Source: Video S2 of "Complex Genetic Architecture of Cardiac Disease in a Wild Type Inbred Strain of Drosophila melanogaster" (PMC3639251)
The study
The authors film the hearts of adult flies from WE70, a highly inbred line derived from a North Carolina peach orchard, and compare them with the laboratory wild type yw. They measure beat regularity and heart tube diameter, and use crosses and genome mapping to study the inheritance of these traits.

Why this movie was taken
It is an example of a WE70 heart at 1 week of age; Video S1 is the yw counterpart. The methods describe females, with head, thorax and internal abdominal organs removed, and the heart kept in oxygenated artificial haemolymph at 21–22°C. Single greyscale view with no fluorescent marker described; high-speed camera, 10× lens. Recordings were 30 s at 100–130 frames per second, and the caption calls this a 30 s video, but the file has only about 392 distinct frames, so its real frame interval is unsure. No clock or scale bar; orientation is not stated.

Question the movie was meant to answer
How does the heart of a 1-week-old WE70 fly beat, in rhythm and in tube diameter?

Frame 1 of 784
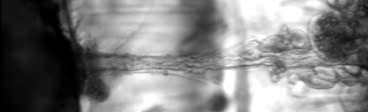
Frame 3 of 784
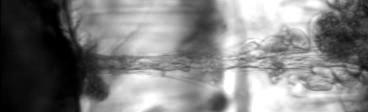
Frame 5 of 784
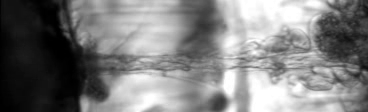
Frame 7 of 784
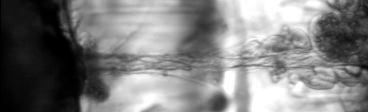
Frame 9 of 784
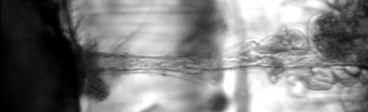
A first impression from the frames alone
Longitudinal fibres lose their waves while the stretch appears to shorten, which suggests active shortening of the longitudinal layer. Seen: at rest the slender stretch carries coarse, looping waves (frames 5, 45, 157, 246, 626, 738). In contraction it becomes fine mesh (frames 1, 271, 533, 667). Per the notes, the mesh persists while the cluster and lobes are drawn toward this stretch. Inference: passive slack fibres should buckle more as their ends approach, but here the waves disappear. That fits fibres that take up their own slack by contracting nearly in phase with the circular myofibrils. Known: adult fly hearts have a ventral longitudinal muscle layer whose part in the beat is poorly defined. Tube rotation or a focus change could mimic the effect.

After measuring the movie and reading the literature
Heart fibre waves vanish without local shortening
In one fly heart, the loopy fibre pattern on a thin stretch of the tube smooths out in all 69 beats that could be scored, but the looped part itself keeps its length; the shortening sits in a small neighbouring zone, so the movie does not show the fibres pulling themselves straight.

The key tests of cause cannot be run here: there are no optical sections, no labels, no perturbation, and one heart. What follows is about motion in the image.

The slender stretch does change its look with each beat. Only four frames fall in a beat, but the beat drifts against the sampling, so 98 beats could be folded into one. At rest the stretch shows coarse loops; in contraction a finer, straighter mesh. Angular spread falls from 16.0 to 12.0 degrees while fine texture is kept. It falls in 69 of 69 scorable beats, and all ten named frames sort correctly. The effect is uneven: at x130-150 the spread rises slightly.

The inferred cause does not follow. The wavy part, x126-188, keeps its length when the waves go (+0.2%, mixed signs over 69 beats), and a landmark grid with three window sizes agrees (-0.1 to 0.2%). The part from x104 to x165 lengthens in 69 of 69 beats, by 3.3% from one pair or about 2% from the grid. Shortening sits at x188-210, in 69 of 69 beats: 10-13% at wave loss, 17-24% later. The first reader was right that the stretch as a whole shortens, but slightly and late: 0.2% at wave loss, 1.3% in late systole, 64 of 64. A synthetic 5% shortening was recovered, so the null has force. Slack fibres "should buckle more as their ends approach", but the ends of the wavy part do not approach.

Why the waves vanish is open. Traction and narrowing act in the right direction, yet warping rest frames by measured motion explains about half a degree of four, and convergence peaks after the waves have begun to return. The remainder is fine-scale straightening or a change of depth or tilt; simple blur is excluded because it raises the spread. Contraction between fixed ends is possible but not favoured by any measurement.

The yw movie has no equivalent stretch. In the text passages and figures opened, the source paper reports rhythm, diameter and fixed myofibrils. The nearest paper opened describes deformable alary tissue and systolic elongation of elastic fibres in Calliphora, so passive deformation of strands is expected. What remains is a modest lead: uneven axial strain with a converging zone that may be a valve, a chamber boundary or a fold seen from one side.

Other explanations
1. Active shortening of the looped fibres taking up their own slack (reader): about 12%. For: beat-locked, near local contraction onset (phase 0.42-0.45 at x140-200); the whole stretch does shorten 1.3% late (64 of 64). Against: no shortening of the wavy part at wave loss; x104-165 lengthens. Not excluded: fibres contracting between fixed ends, which would straighten without shortening the segment. Untested.
2. Focal-plane shift, tilt or rotation as the main cause: about 35%, counted inside the best reading. For: a different fine texture appears and the in-plane warp fails. Against plain blur: blur cuts fine texture first and raises spread (18.0° at sigma 0.8). Not separable in one view.
3. Lateral narrowing alone: under 5%. A squeeze to 0.7 is needed for 12.7°; at most 9% is measured.
4. Codec, repeated-frame or drift artefact: under 2%. Phase-locked over 69 of 69 beats.
5. Active contraction confined to x188-210 pulling the left part straight: about 20%, counted inside the best reading. For: -10 to -13%, then -17 to -24%, over landmark choices. Against: different time course from the spread; folding or tilt out of plane would look the same.

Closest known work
Nearest: PMC10822924 (opened), review of alary muscles. It describes the ventral longitudinal muscle under the adult heart, its suggested role in a dorsal diaphragm, the extreme deformability of larval alary muscles, and, citing Jensen 1973 in Calliphora, elongation of elastic fibres from the alary muscles in systole with little elongation of the muscle fibres. Same: strands on the heart deform passively with the beat. Left as new: beat-by-beat loss of waviness on the tube and uneven axial strain along it, in one Drosophila heart.
PMC10744189 (opened) and PMC5044875 (opened): origin and genetics of these ventral muscles; no beat mechanics in the passages read. PMC5044875 also notes valve pairs in A2, A3 and A4, one possible identity for x188-210.
PMC10130661 (opened): fly heart overview; no axial strain in the passages read.
Eight searches, by titles and openings, showed no report of axial strain or fibre straightening per beat in the adult fly heart; open-licence literature only.

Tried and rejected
Raw-frame PCA had drift as its first component, so detrended frames were used. Optical flow had 0.37 px closure error and patchy columns; replaced by landmark matching, then repeated on a 100-point grid with three windows. Simulated blur, squeeze, stretch, shortening, shift and measured warp do not reproduce the texture change. Landmark x230 may be held by static background, so x210-230 strain (-3.5%, then +14.4%) is not used. Tracking at x200-214 is the weakest (single-chain NCC 0.85-0.88 at two points, 0.95 at x210), hence the stated range. An earlier wording, that the stretch does not shorten at all, was dropped: x104-256 is 1.3% shorter late in 64 of 64 beats.

